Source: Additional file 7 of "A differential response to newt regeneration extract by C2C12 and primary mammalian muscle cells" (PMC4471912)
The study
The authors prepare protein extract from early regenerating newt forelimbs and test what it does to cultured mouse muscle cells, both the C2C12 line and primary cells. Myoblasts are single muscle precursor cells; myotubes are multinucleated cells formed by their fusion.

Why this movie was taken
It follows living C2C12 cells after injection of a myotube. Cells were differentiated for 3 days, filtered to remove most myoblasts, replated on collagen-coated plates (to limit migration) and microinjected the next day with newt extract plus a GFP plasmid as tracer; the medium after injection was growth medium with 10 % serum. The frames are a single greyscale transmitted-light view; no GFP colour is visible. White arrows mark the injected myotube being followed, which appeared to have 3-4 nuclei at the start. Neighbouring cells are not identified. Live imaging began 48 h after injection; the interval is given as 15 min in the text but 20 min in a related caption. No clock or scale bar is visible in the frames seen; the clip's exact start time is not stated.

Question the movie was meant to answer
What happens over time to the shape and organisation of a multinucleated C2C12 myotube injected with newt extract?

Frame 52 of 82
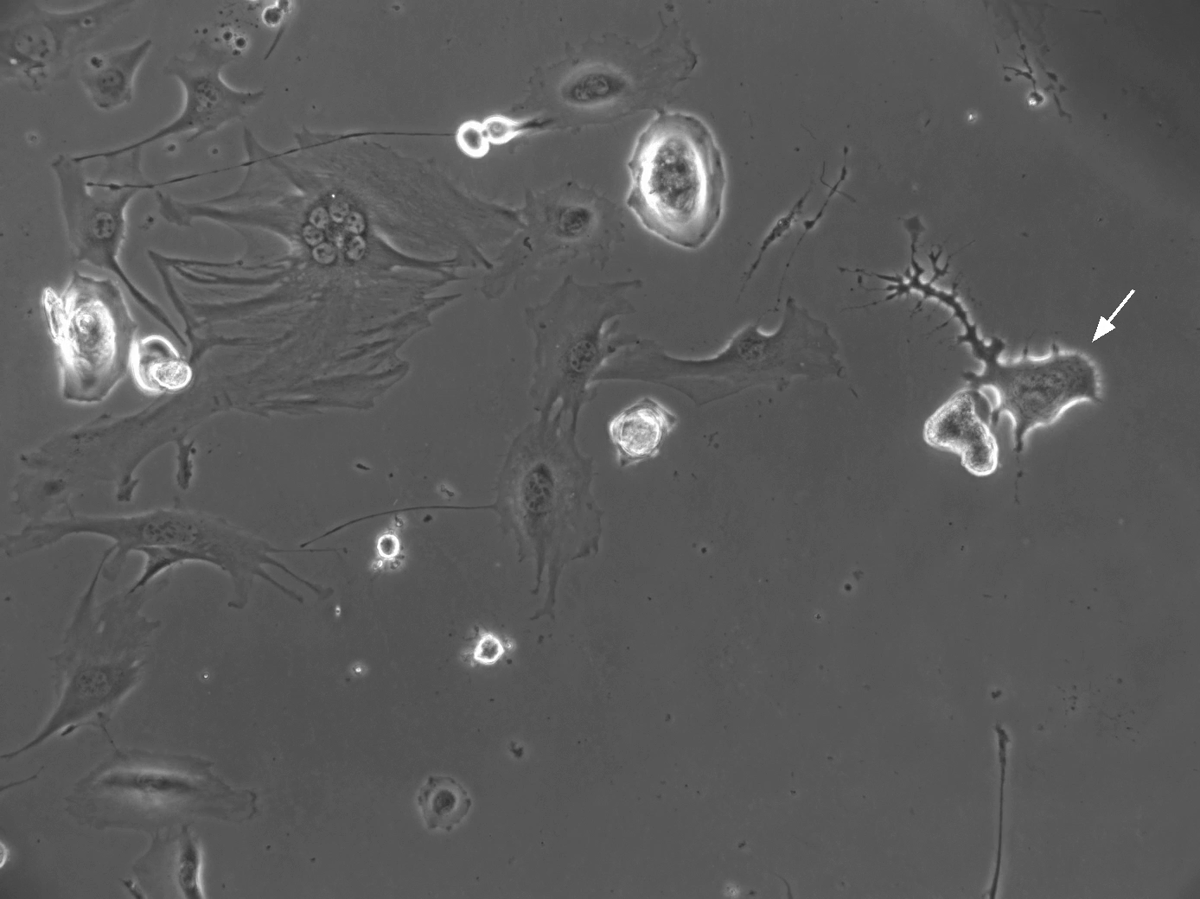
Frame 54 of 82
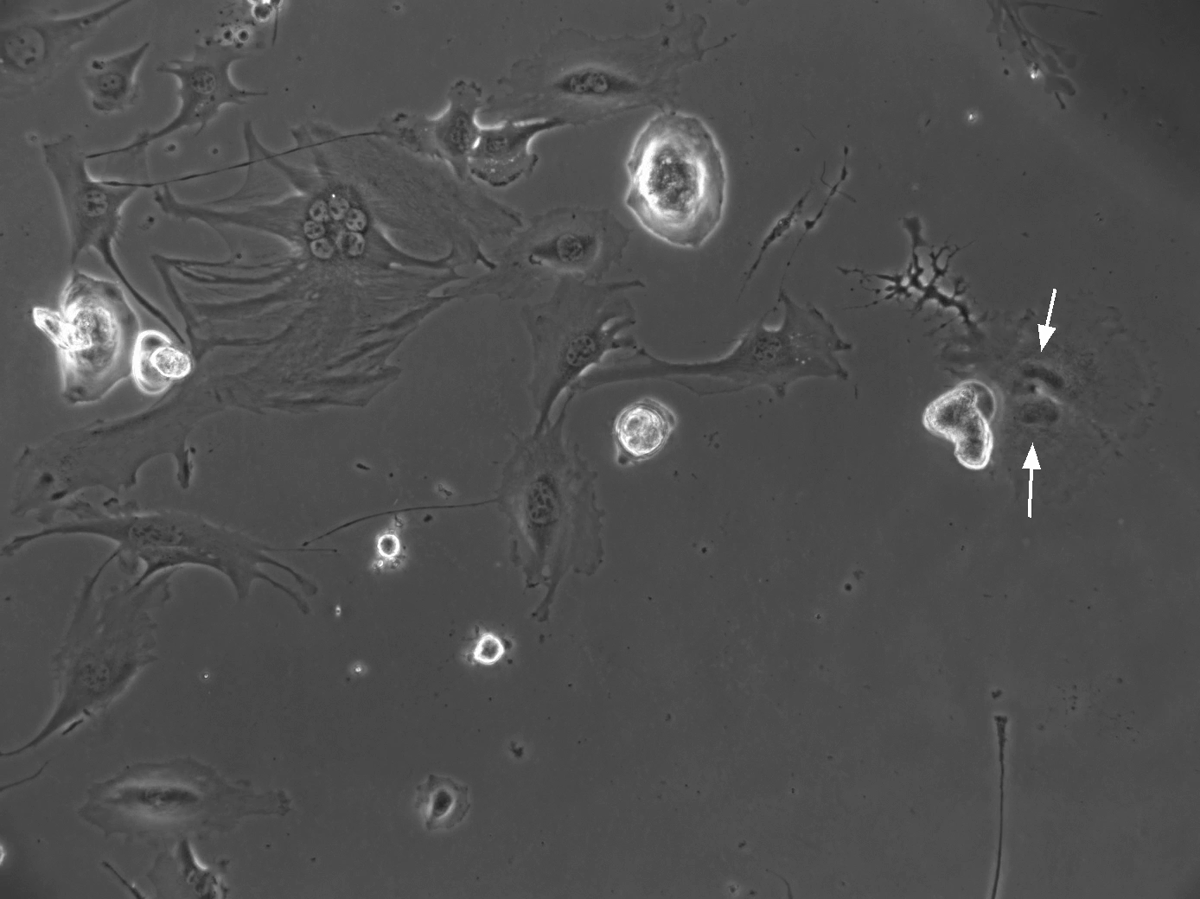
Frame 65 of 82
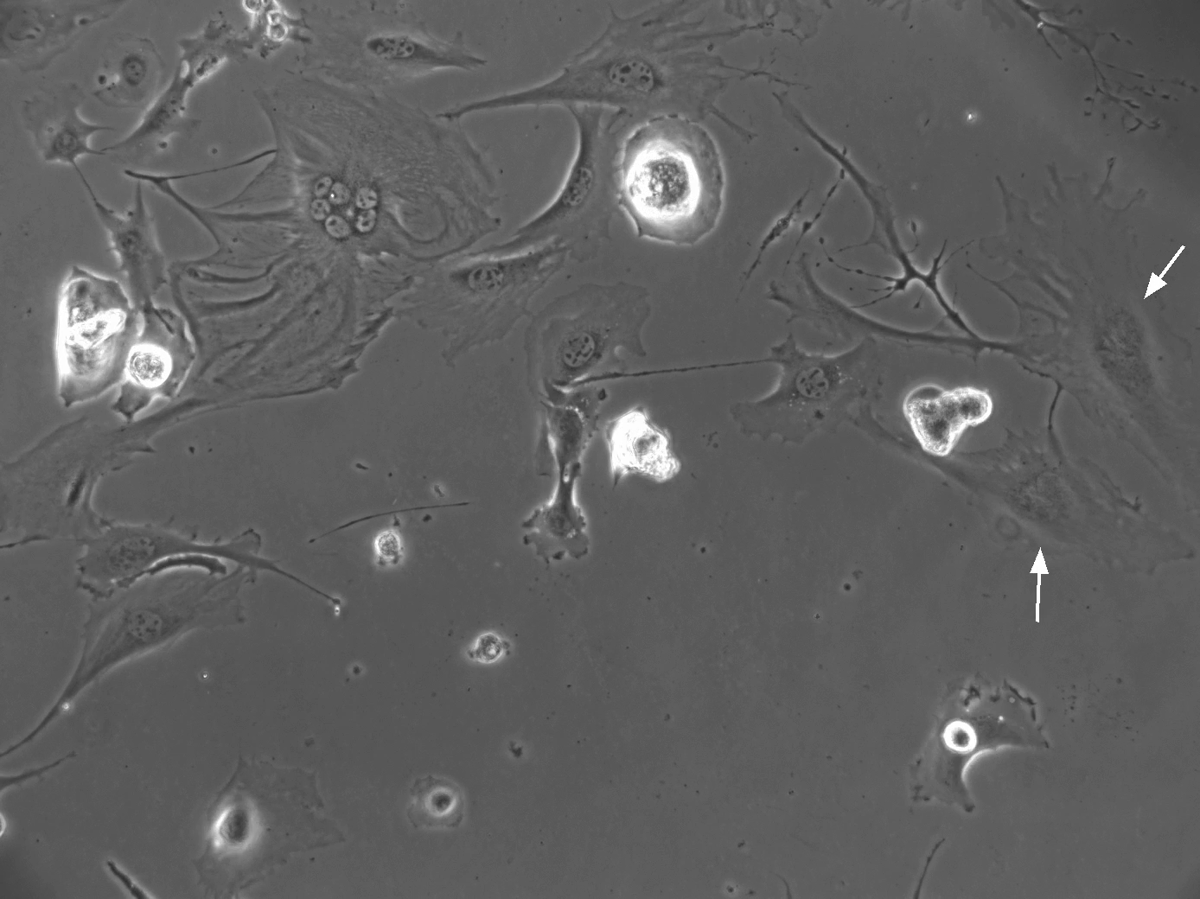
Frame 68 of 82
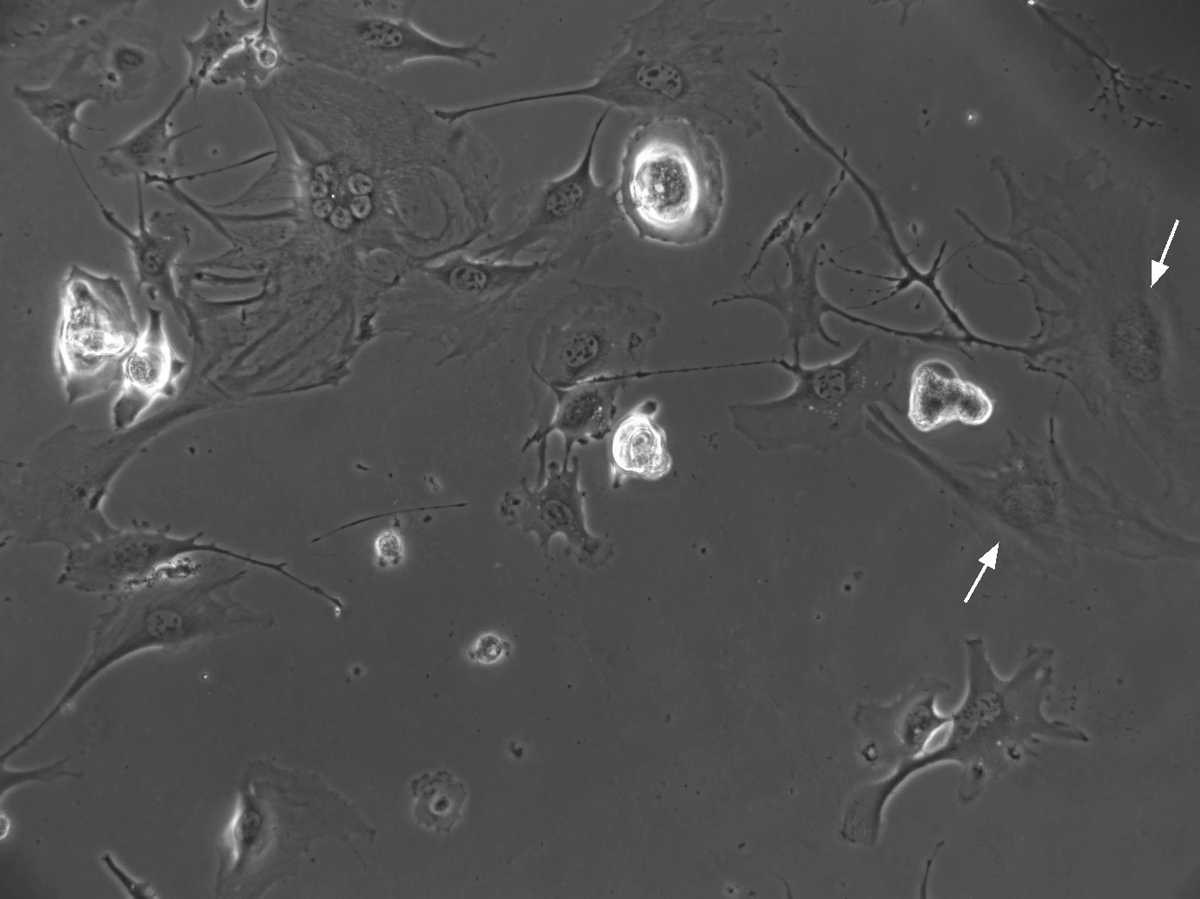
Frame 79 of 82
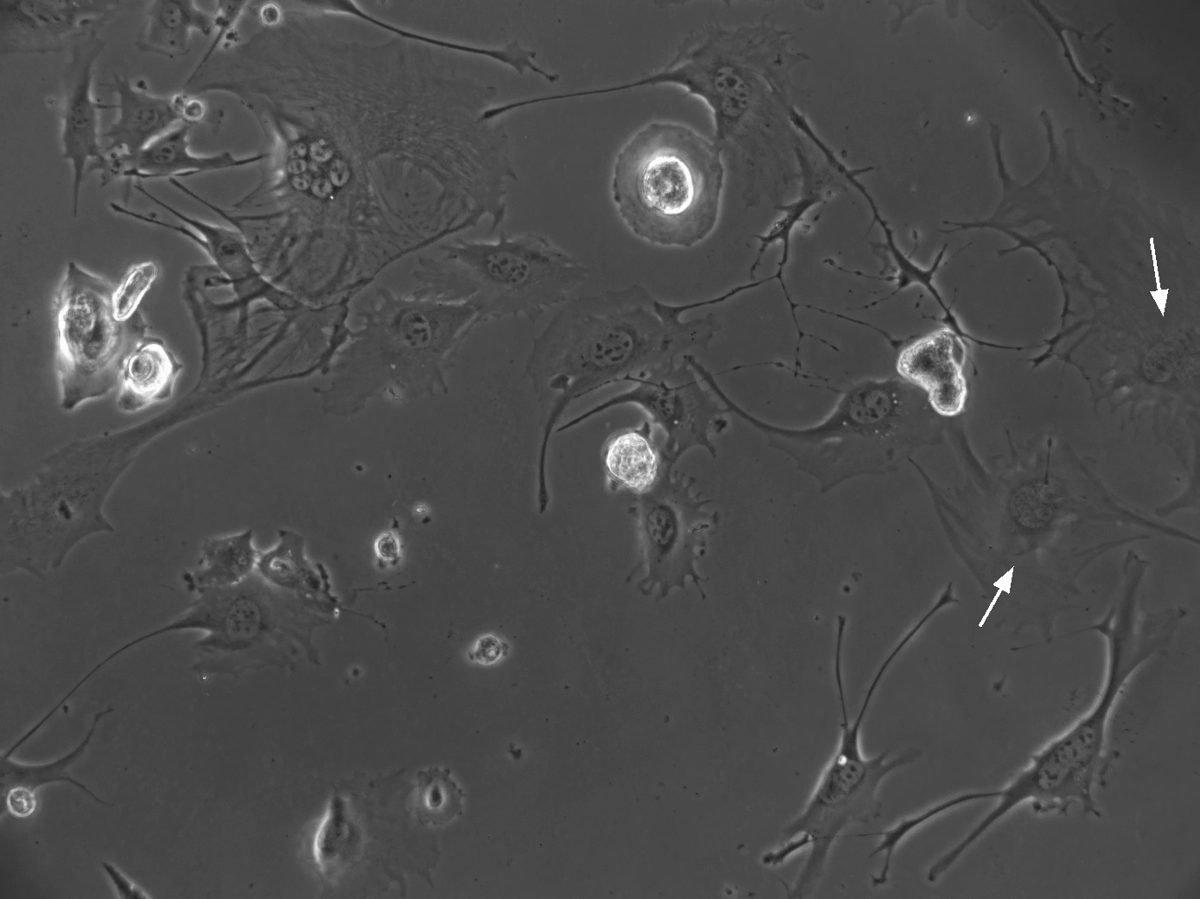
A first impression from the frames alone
The injected four-nucleus myotube probably separates through one shared mitosis, not by cellularisation between intact nuclei. Frames: four outlined nuclei are present until 49. At 50 the sheet collapses and all outlines disappear together. A dark bar is seen at 51 and two parallel dark bars flank a cleft at 53-54. Two territories follow, each with one broad granular nucleus about twice the average area of the original four. Established: fragmentation between intact nuclei should leave normal-sized nuclei outlined, while mitosis dissolves envelopes and can pool chromosomes. Inference: the expected dedifferentiation event is here a division that yields two probably polyploid mononucleate cells. This changes what mononucleate progeny mean, since they need not be restored myoblasts.

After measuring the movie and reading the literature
"Fragmenting" muscle cell looks like a dividing cell
One muscle cell with four nuclei, shown as breaking apart after injection of newt extract, instead looks as if it divides by mitosis: its four nuclei vanish together, two dark chromosome-like bars move apart and two cells follow, but no DNA marker was filmed to prove it.

The limits come first. This is one injected cell, with no DNA, spindle or muscle marker, no GFP channel and no buffer-injected movie. What follows concerns the manner of its separation, not its cause.

The arrowed cell is offered as a C2C12 myotube that fragments after newt-extract injection. At full resolution it looks like a dividing cell. Until frame 49 it is a flat sheet with four outlined nuclei. One frame later it has pulled in and all four outlines are gone. A bent dark bar appears at 51; at 53-54 two dark bodies flank a bright cleft, and by 54 the cell is flattening again, so hidden nuclei are an unlikely excuse. The upper body measures 48 x 12 px; the lower is in two pieces about 38 px away. Automatic segmentation missed the figures at 51 and 53, which rest on the eye.

Two sheets then spread. Nuclear areas are 2.0-3.4 times the original mean. The lower cell ends with one round granular nucleus. The upper shows a cleft at 62-67 and may hold two lobes or nuclei. So a single large nucleus is clear in 1 of 2 parts, and ploidy is inferred.

The dish holds a comparison. An unarrowed two-nucleus cell loses its outlines, rounds and splits in frames 3-7 into a one-nucleus and a two-nucleus cell. The latter rounds at 45 and splits by 48 into two one-nucleus cells. That is 2 of 2 divisions, but one lineage. Against a wide reading, a neighbour with six or seven nuclei does not divide in the sampled frames. In the single primary-myotube movie, nuclei stay outlined in sampled frames while the parts separate.

The paper reports this event as fragmentation, with the same frames in Additional file 6. Its Ki-67 result in injected C2C12 myotubes, and none in primary cells, fits a mitotic route in C2C12. The passages I read never call the separation a division.

The nearest result I opened is bipolar mitosis of two-nucleus epithelial cells giving some near-tetraploid daughters. Muscle studies I opened have fragmentation first, division later. The Rb/ARF muscle paper could not be opened. I therefore call this a new case of a known kind. The deciding test is H2B and tubulin imaging of GFP-positive injected cells beside buffer-injected ones.

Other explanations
(a) Cellularisation between intact nuclei, sorted two and two (about 4 %). Against: no outlined nuclei at 50-55, dark bars instead. Weakly for: the upper part may hold two nuclei or lobes.
(b) Contraction hides intact nuclei, then tearing (about 5 %). For: rounding spoils the optics, and the cell stays tethered at the upper left. Against: at 54 the cell is already flat and still shows bars, not nuclei.
(c) Mitosis that is not one clean bipolar division: multipolar, separate spindles, or one part with two nuclei (about 25 %, within mitosis). For: bent bar at 51, lower body in two pieces at 54, dot in the cleft, cleft in the upper nuclear region at 62-67, and the neighbour's first division left a two-nucleus daughter.
(d) Apoptosis (about 1 %). Against: both parts spread and persist to frame 82.
(e) A cycling multinucleate C2C12 cell (failed cytokinesis or recent fusion) and not a terminally differentiated myotube. Concerns identity, not mechanism; open.
(f) Extract caused the mitosis: cannot be told. Unarrowed two-nucleus cells divide too, though whether they were injected is also unknown.

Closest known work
Nearest opened: PMC5355243 (passages): live imaging plus FISH of two-nucleus human epithelial and mesothelial cells shows bipolar and multipolar mitoses, some giving near-tetraploid one-nucleus daughters. Same: multinucleate cell, shared division. Differs: not muscle, two nuclei, ploidy measured. What is left as new: a four-nucleus C2C12 cell published as fragmentation shows the same kind of event.
PMC4471912 (source, opened): same event, called fragmentation.
PMC4765497 (passages): C2C12 and newt myotubes fragment through a cell-death programme; fragments divide afterwards. Opposite order.
PMC509293 (passages): salamander fibres cellularise or fragment without S phase; progeny divide afterwards. Opposite order.
PMC13612385 (passages): mammalian muscle loses centrosomes on differentiation; bears on rival (e).
Not readable: PMC2919350 (Rb/ARF loss in mammalian muscle). Not found: McGann 2001. Either could already show mitosis of multinucleate myotubes.

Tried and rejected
Automatic dark-object segmentation missed the bar at 51 and the masses at 53, so bar shape at those frames is by eye and nuclear areas are hand-read. Fixing the frame interval from the figure labels failed. A splice or skipped frames at 49-50: whole-field change there is ordinary and neighbours move smoothly. The claim that both parts have one nucleus: rechecked over 57-80 and narrowed to the lower part. Mitosis in the primary movie: none in sampled frames; not every frame was viewed.

